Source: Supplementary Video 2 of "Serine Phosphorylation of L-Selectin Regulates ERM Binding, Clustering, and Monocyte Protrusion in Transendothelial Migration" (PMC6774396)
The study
The authors use human monocyte-like THP-1 cells expressing normal or mutant forms of the adhesion molecule L-selectin, and test how two serines in its cytoplasmic tail affect behaviour while the cells cross an endothelial layer.

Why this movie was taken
It is an example from the flow assays in which protrusions were counted. THP-1 cells carrying GFP-tagged L-selectin are perfused at 1.5 dyn/cm2 over a HUVEC monolayer activated overnight with TNF-alpha. Which L-selectin form this cell carries (normal, S364A, S367A or both serines mutated) is not stated. Left panel: GFP fluorescence (green), reporting tagged L-selectin in the THP-1 cell. Right panel: greyscale, apparently transmitted light, same field, also showing the unlabelled endothelium. The methods give a 10x objective and one image every 10 s; the file contains repeated frames, so use the printed clock, which appears to run from about 00:00:59 to 00:13:18. The scale bar length is not stated.

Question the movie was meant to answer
Does a THP-1 cell on activated endothelium form protrusions, and if so how many, when and where?

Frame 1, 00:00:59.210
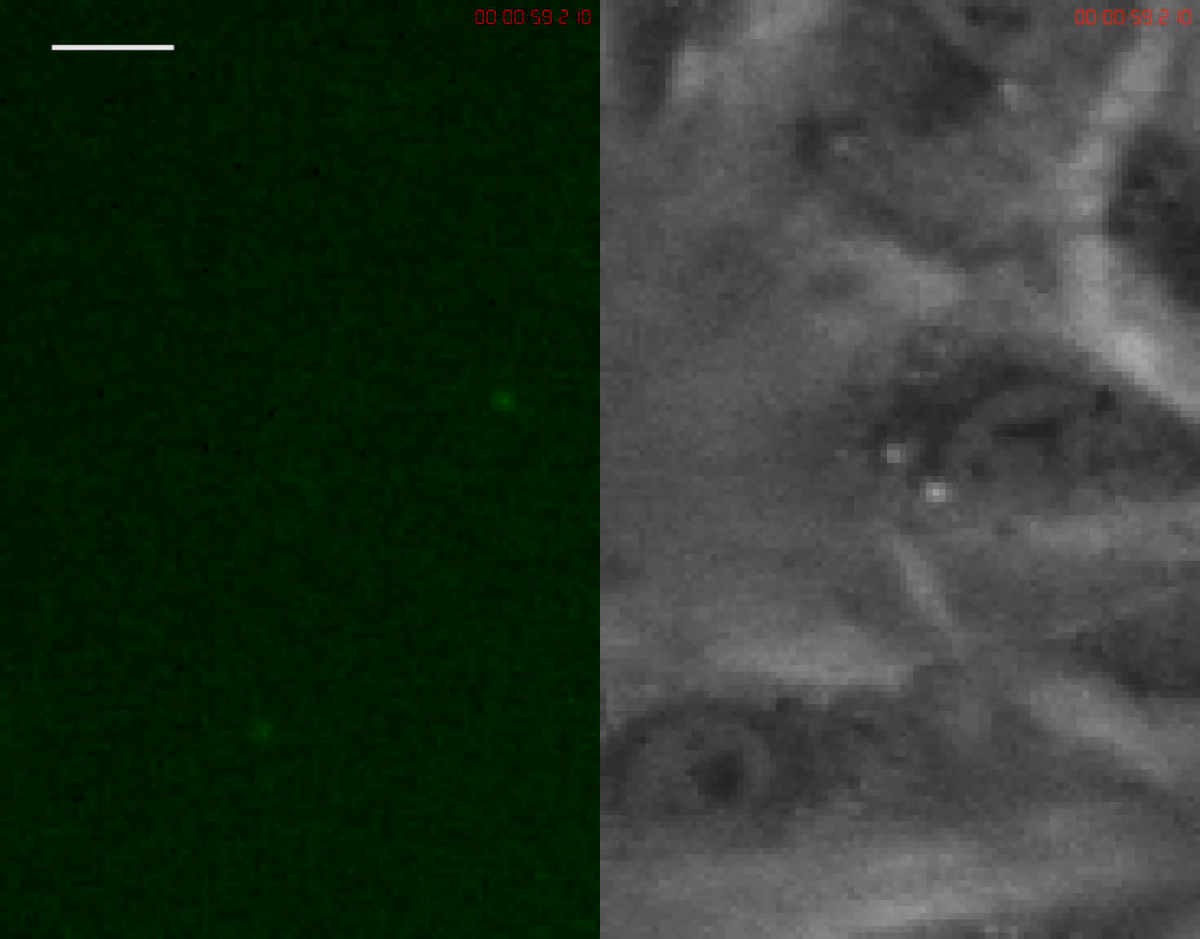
The endothelium is still waiting for its monocyte: HUVECs form a flattened, apparently continuous layer, with oval nuclei and granular cytoplasm in several cells, but no rounded cell body lies on top. Overnight TNF-alpha is known to make such cells display E-selectin, VCAM-1, ICAM-1 and chemokines, none of which is labelled here. Under flow, selectin bonds normally slow a monocyte into rolling. Chemokine signals then activate its integrins so that it arrests, spreads, and pushes actin-driven protrusions between or through endothelial cells.

L-selectin sits on the monocyte's surface, and its short cytoplasmic tail binds calmodulin and ERM proteins, linking it to actin and influencing its shedding. Phosphorylation of the tail serines, S364 and S367, probably tunes those links. The experiment asks whether changing them alters protrusion, though this cell's variant is unstated.

L-selectin-GFP is near background, with only two faint specks, each far smaller than a THP-1 cell. They could be membrane fragments left by earlier cells, or endothelial autofluorescence; the frame cannot decide. The two refractile granules beside the central endothelial nucleus carry no matching GFP, so they are probably endothelial vesicles or debris. The protrusion count therefore starts at zero, before capture.

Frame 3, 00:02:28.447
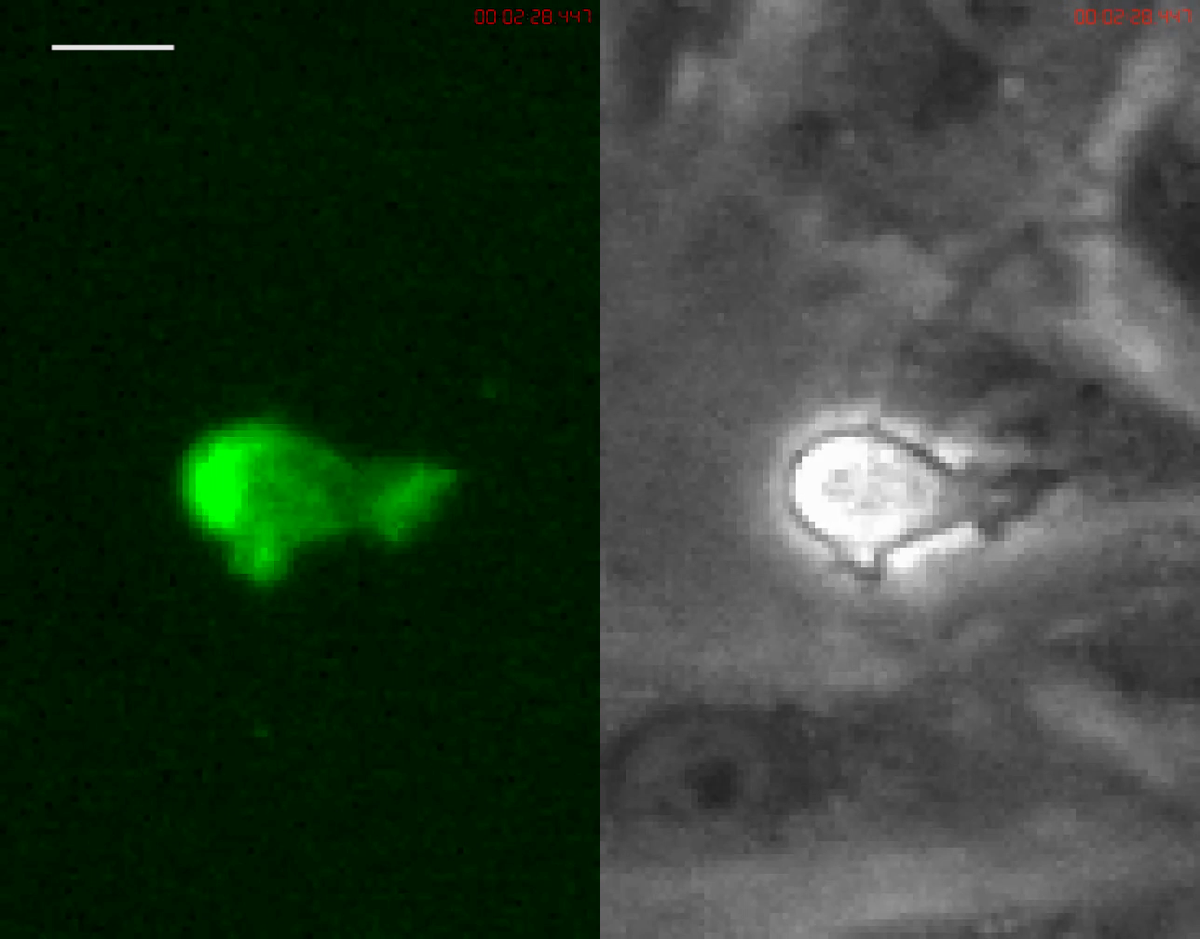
A THP-1 cell has arrested on the activated endothelium and already polarised, all within the minute since the layer was last seen empty. Its capture was not recorded, so it could have arrived by rolling or by crawling in. The body remains round and highly refractile, so most of it still sits above the HUVECs. It extends one large protrusion beside the central endothelial nucleus, with a narrow neck opening into a small fan containing L-selectin-GFP. A second, short protrusion emerges from its flank.

Actin polymerisation probably drives both, after chemokine signals activated integrins. In other flow assays, monocytes beneath the endothelium are recognised by a phase-dark appearance [PMC13403075], and the neck could be squeezed through a gap. However, the HUVEC was already dark here before the cell arrived, so the darkness around the fan does not tell us its depth, and a lamellipod on top would look similar.

L-selectin-GFP is strongest at the pole opposite the fan, suggesting rear clustering, though cell thickness contributes. The faint GFP specks predate this cell, so they did not come from it.

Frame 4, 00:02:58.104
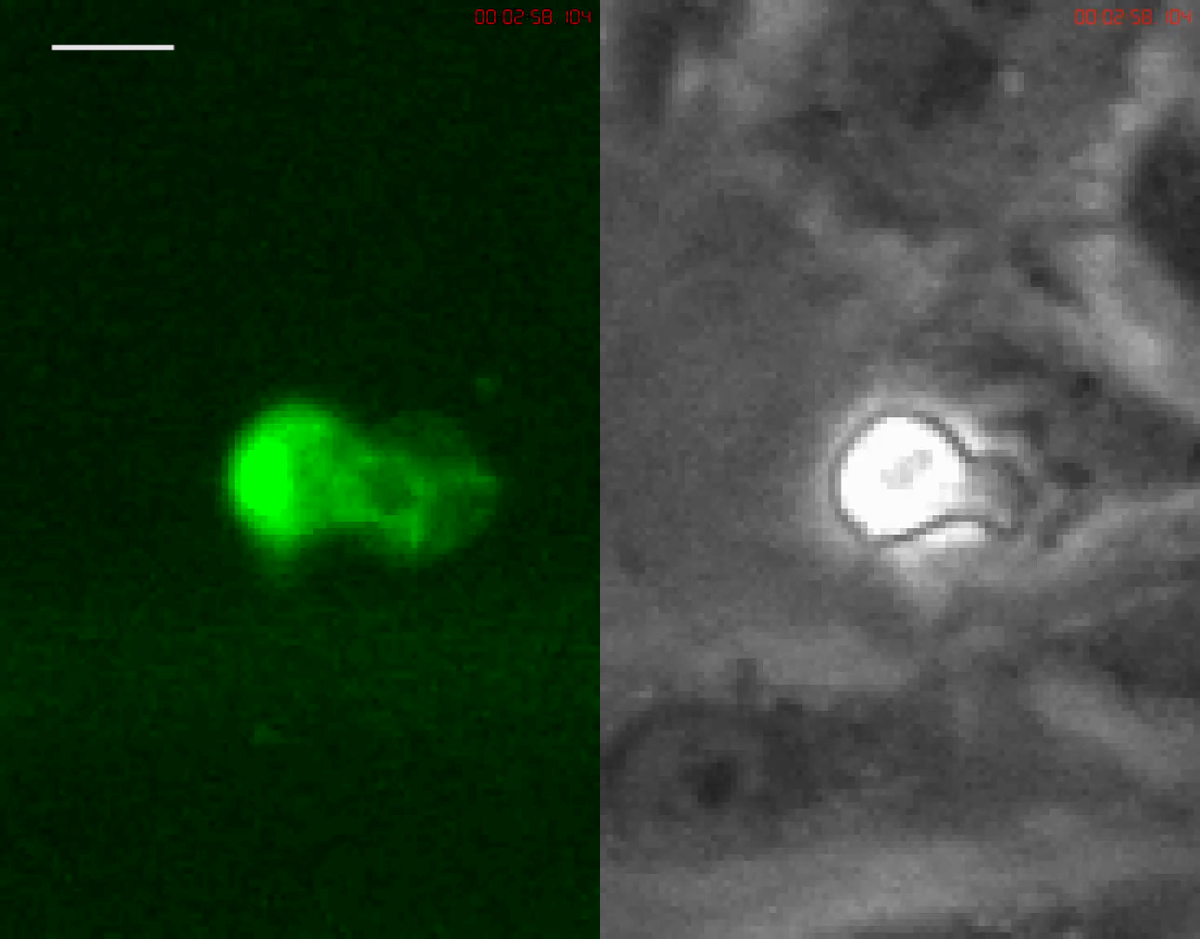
The THP-1 cell is advancing into its main protrusion. Over about 30 s its rounded body has moved forward while the fan has spread into a broader, rounded sheet. The waist between them stays in nearly the same place relative to the endothelium, as expected if the cell is feeding through a fixed gap. A cell crawling along the surface could briefly look the same.

The refractile body is somewhat smaller, and a greyer, outlined lobe now lies just beyond the waist, so cytoplasm is probably flowing forward, driven by actin growth in front and myosin contraction behind. L-selectin-GFP rims this lobe around a dim centre, perhaps an organelle or a membrane fold. The thin sheet ahead, barely visible in transmitted light, may be under the endothelium, though its depth is unresolved.

The flank protrusion is losing out: its L-selectin-GFP has dimmed about threefold while its tip has hardly retreated, so it is thinning rather than gone, and one protrusion now dominates. L-selectin-GFP remains strongest at the rear, so that polarity has persisted.

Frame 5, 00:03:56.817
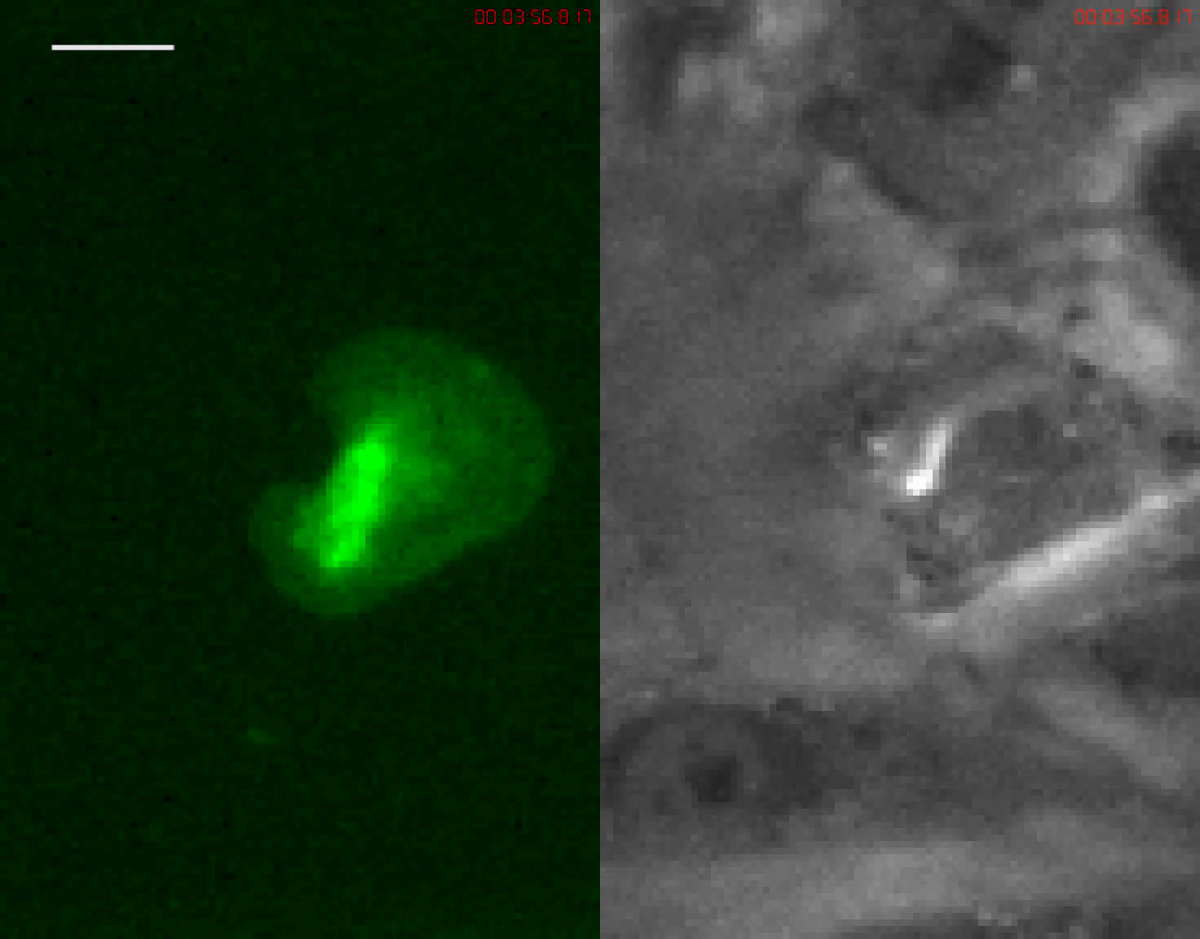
The THP-1 cell has now passed nearly all of its bulk into the spreading sheet, the strongest evidence so far for diapedesis, although flattening on top remains possible because depth is not resolved. In about a minute the round refractile body has disappeared, while a thin sheet has expanded well beyond the old fan. What stays bright is a narrow strip along the sheet's rear edge, where L-selectin-GFP is dim, so it is probably a halo at that edge rather than leftover cell body. Its brightest end lies where an endothelial granule should be. L-selectin-GFP shows a smaller lobe behind the strip, over the site of the earlier flank protrusion.

The sheet no longer looks refractile, as expected beneath the endothelium, but it overlies the naturally dark zone around the central endothelial nucleus, which contributes to its darkness.

L-selectin-GFP is concentrated in a bar close to the former waist. It probably marks rear membrane, folded or squeezed in a slit-like gap. The dimmer sheet largely reflects thinning, so it does not demonstrate shedding.

One side of the sheet runs straight along a bright endothelial ridge, perhaps a border confining its spread. The single dominant protrusion has become most of the cell, and its broad edge suggests continued actin-driven spreading.

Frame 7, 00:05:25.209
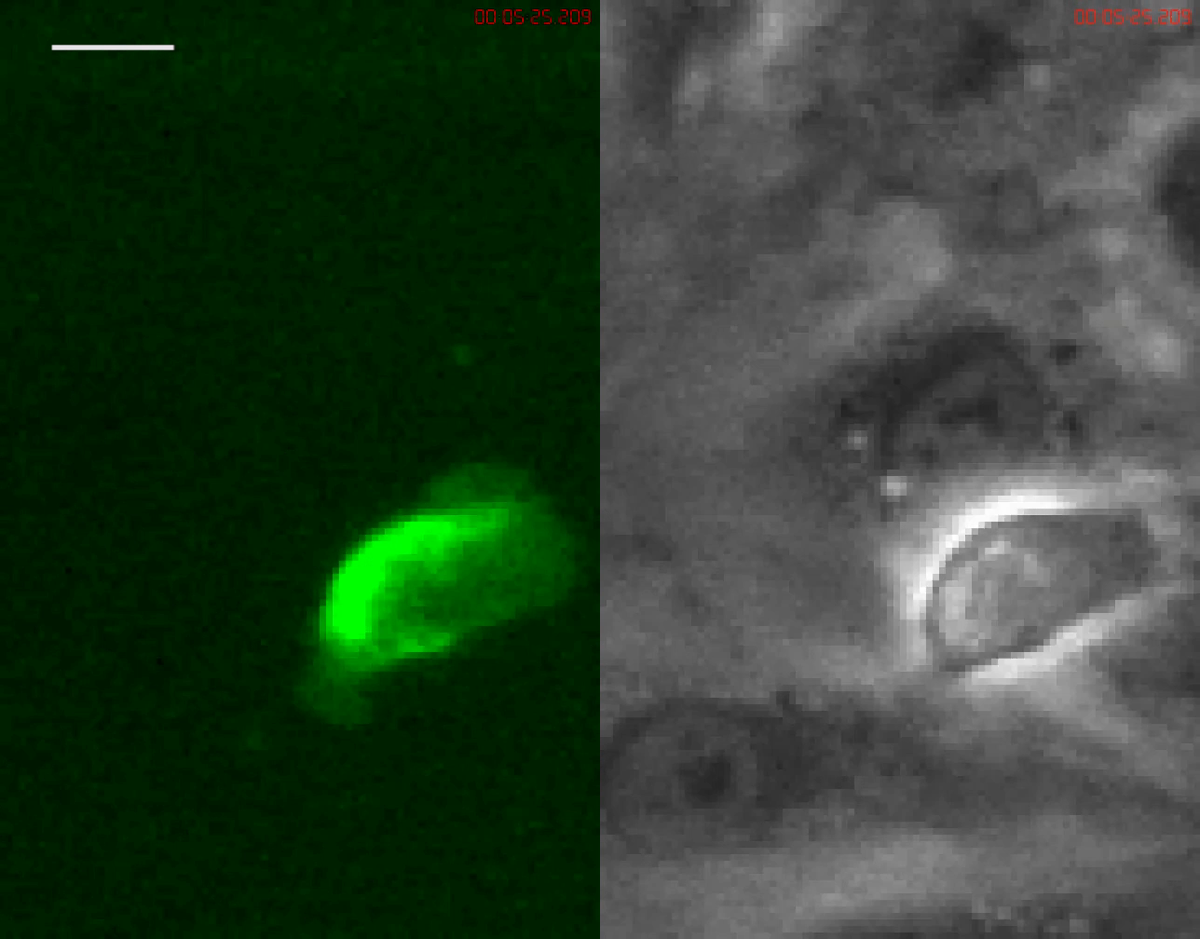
The THP-1 cell is leaving its original site and gathering its spread sheet into a compact, elongated body. The bright strip at its rear edge first lengthened into an arc and the sheet's leading margin became irregular. Only then did the cell shift away from the central endothelial nucleus, which is now uncovered. Myosin contraction and loosening of rear adhesions could drive this, while thin membrane continues to explore.

L-selectin-GFP now forms a strong crescent along the side facing the vacated site, probably the trailing side; thicker or folded membrane may add to it. Dim lobes reach past both ends of the crescent, so low-lying membrane persists beyond the outlined body.

The cell has regained a sharp outline and halo, which suggest thickness. Elsewhere, a phase-dark monocyte that turns phase-bright again is scored as having returned to the upper surface, called reverse transendothelial migration [PMC13403075]. This cell could have done so after a brief stay below, or it may only have flattened and rounded up on top. The bright ridge has also shifted with the cell, so it is not a fixed barrier; it may be displaced endothelium or partly the cell's own halo.

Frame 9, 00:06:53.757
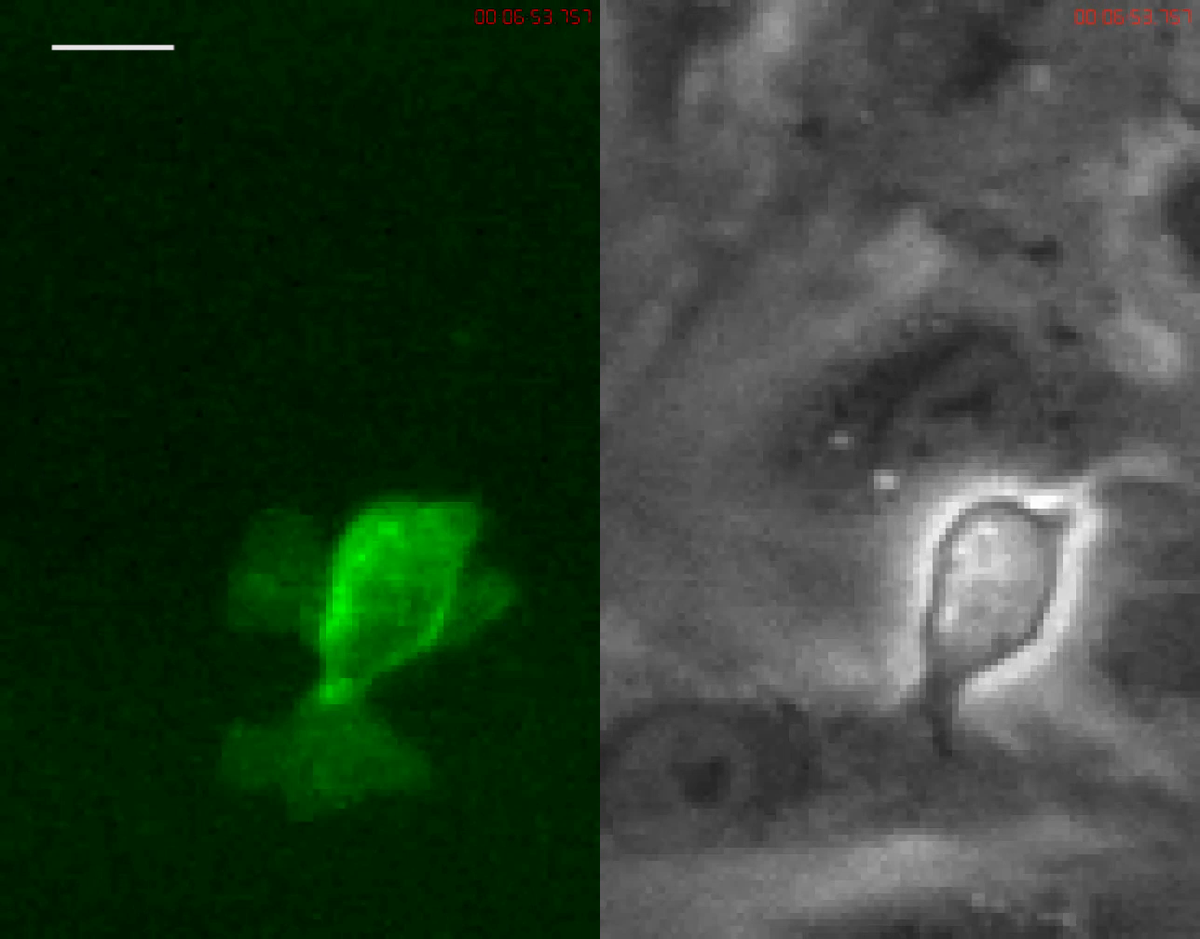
The THP-1 cell has stopped moving off and is now probing in several directions, so its single-front polarity has broken down. It first withdrew its broad front and rounded into a teardrop, while the small lobe at its tapered end grew into a fan. That fan is now large and ragged-edged, joined to the body by a narrow neck. A second lobe has spread from the flank that carried the L-selectin-GFP crescent and a third from the opposite flank, while the lobe at the blunt end has gone. Local actin polymerisation probably drives each.

The lobes are almost invisible in transmitted light, whereas the body keeps its halo. Thin membrane may therefore be spreading beneath the HUVECs from a thick body still above, with the neck at a gap, though depth is unresolved.

The L-selectin-GFP crescent has weakened and signal is more even, with a bright spot at the neck, either clustering or folded membrane. The brightest region has lost about 40% of its signal while the whole cell has lost only a few per cent, so the protein has mainly been redistributed rather than bleached or degraded. Lobes from this side make my "trailing side" label doubtful.

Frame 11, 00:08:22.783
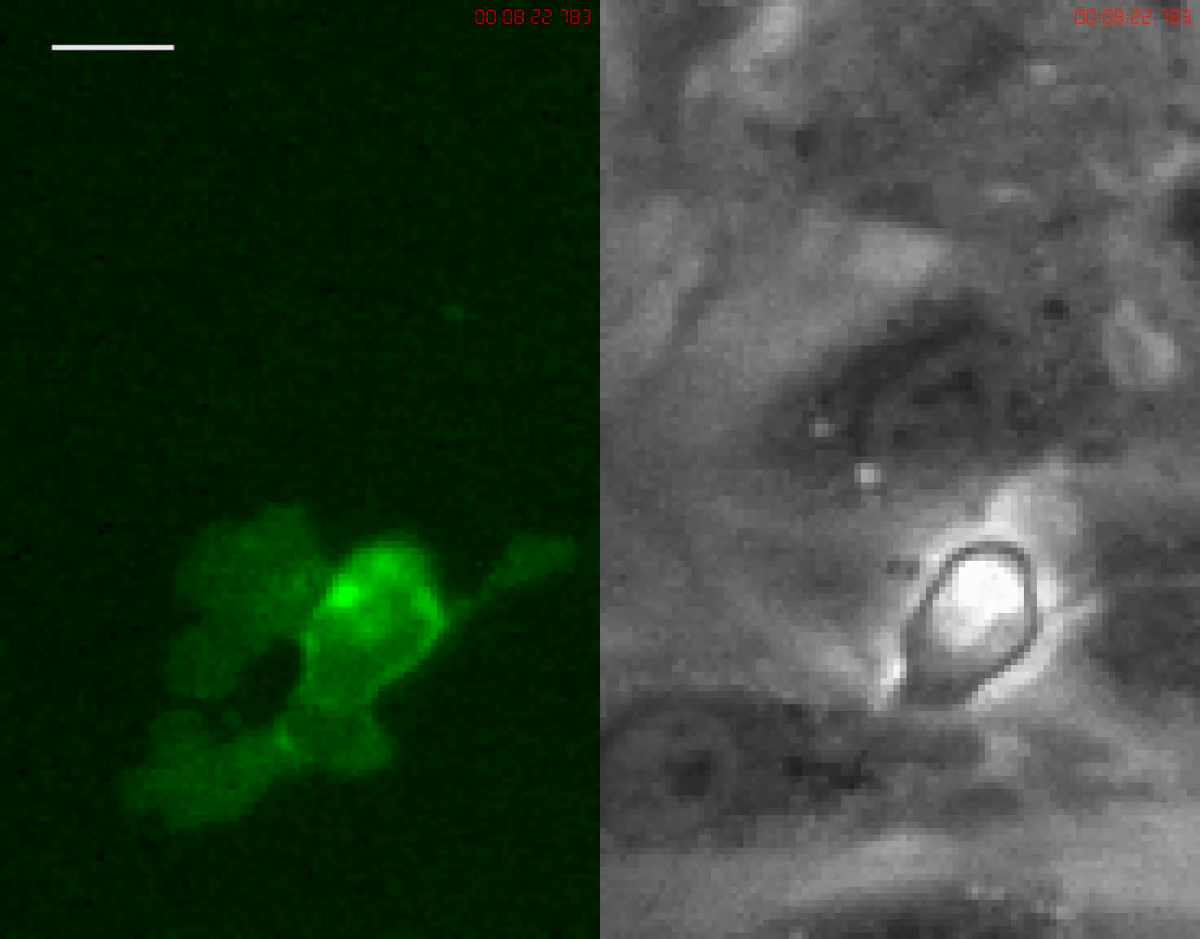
The THP-1 cell is committing more membrane to its thin lobes while its thick body shrinks, which fits a renewed, partial attempt at diapedesis. The flank lobe enlarged first. The ragged fan then divided, and its longer branch now reaches toward the neighbouring endothelial nucleus. These two spreading regions curve around a GFP-poor patch, probably uncovered ground between separately growing actin fronts. The opposite lobe has become a long, thin stalk with a small pad. Its tip advanced by nearly half a scale bar, so it was still extending, perhaps along the endothelium, while its base narrowed. At least three protrusive regions therefore persist, but they are no longer equal.

The body has shortened from its blunt end, and its narrow neck has become a broad base. A gap could have stretched, but the widening weakens my case for a tight pore. The brighter refractile interior suggests that the remaining body is rounded and still mostly above the HUVECs, with the nearly invisible lobes possibly below.

L-selectin-GFP is again strongest near the blunt pole and upper flank, away from the advancing branch, although cell thickness contributes.

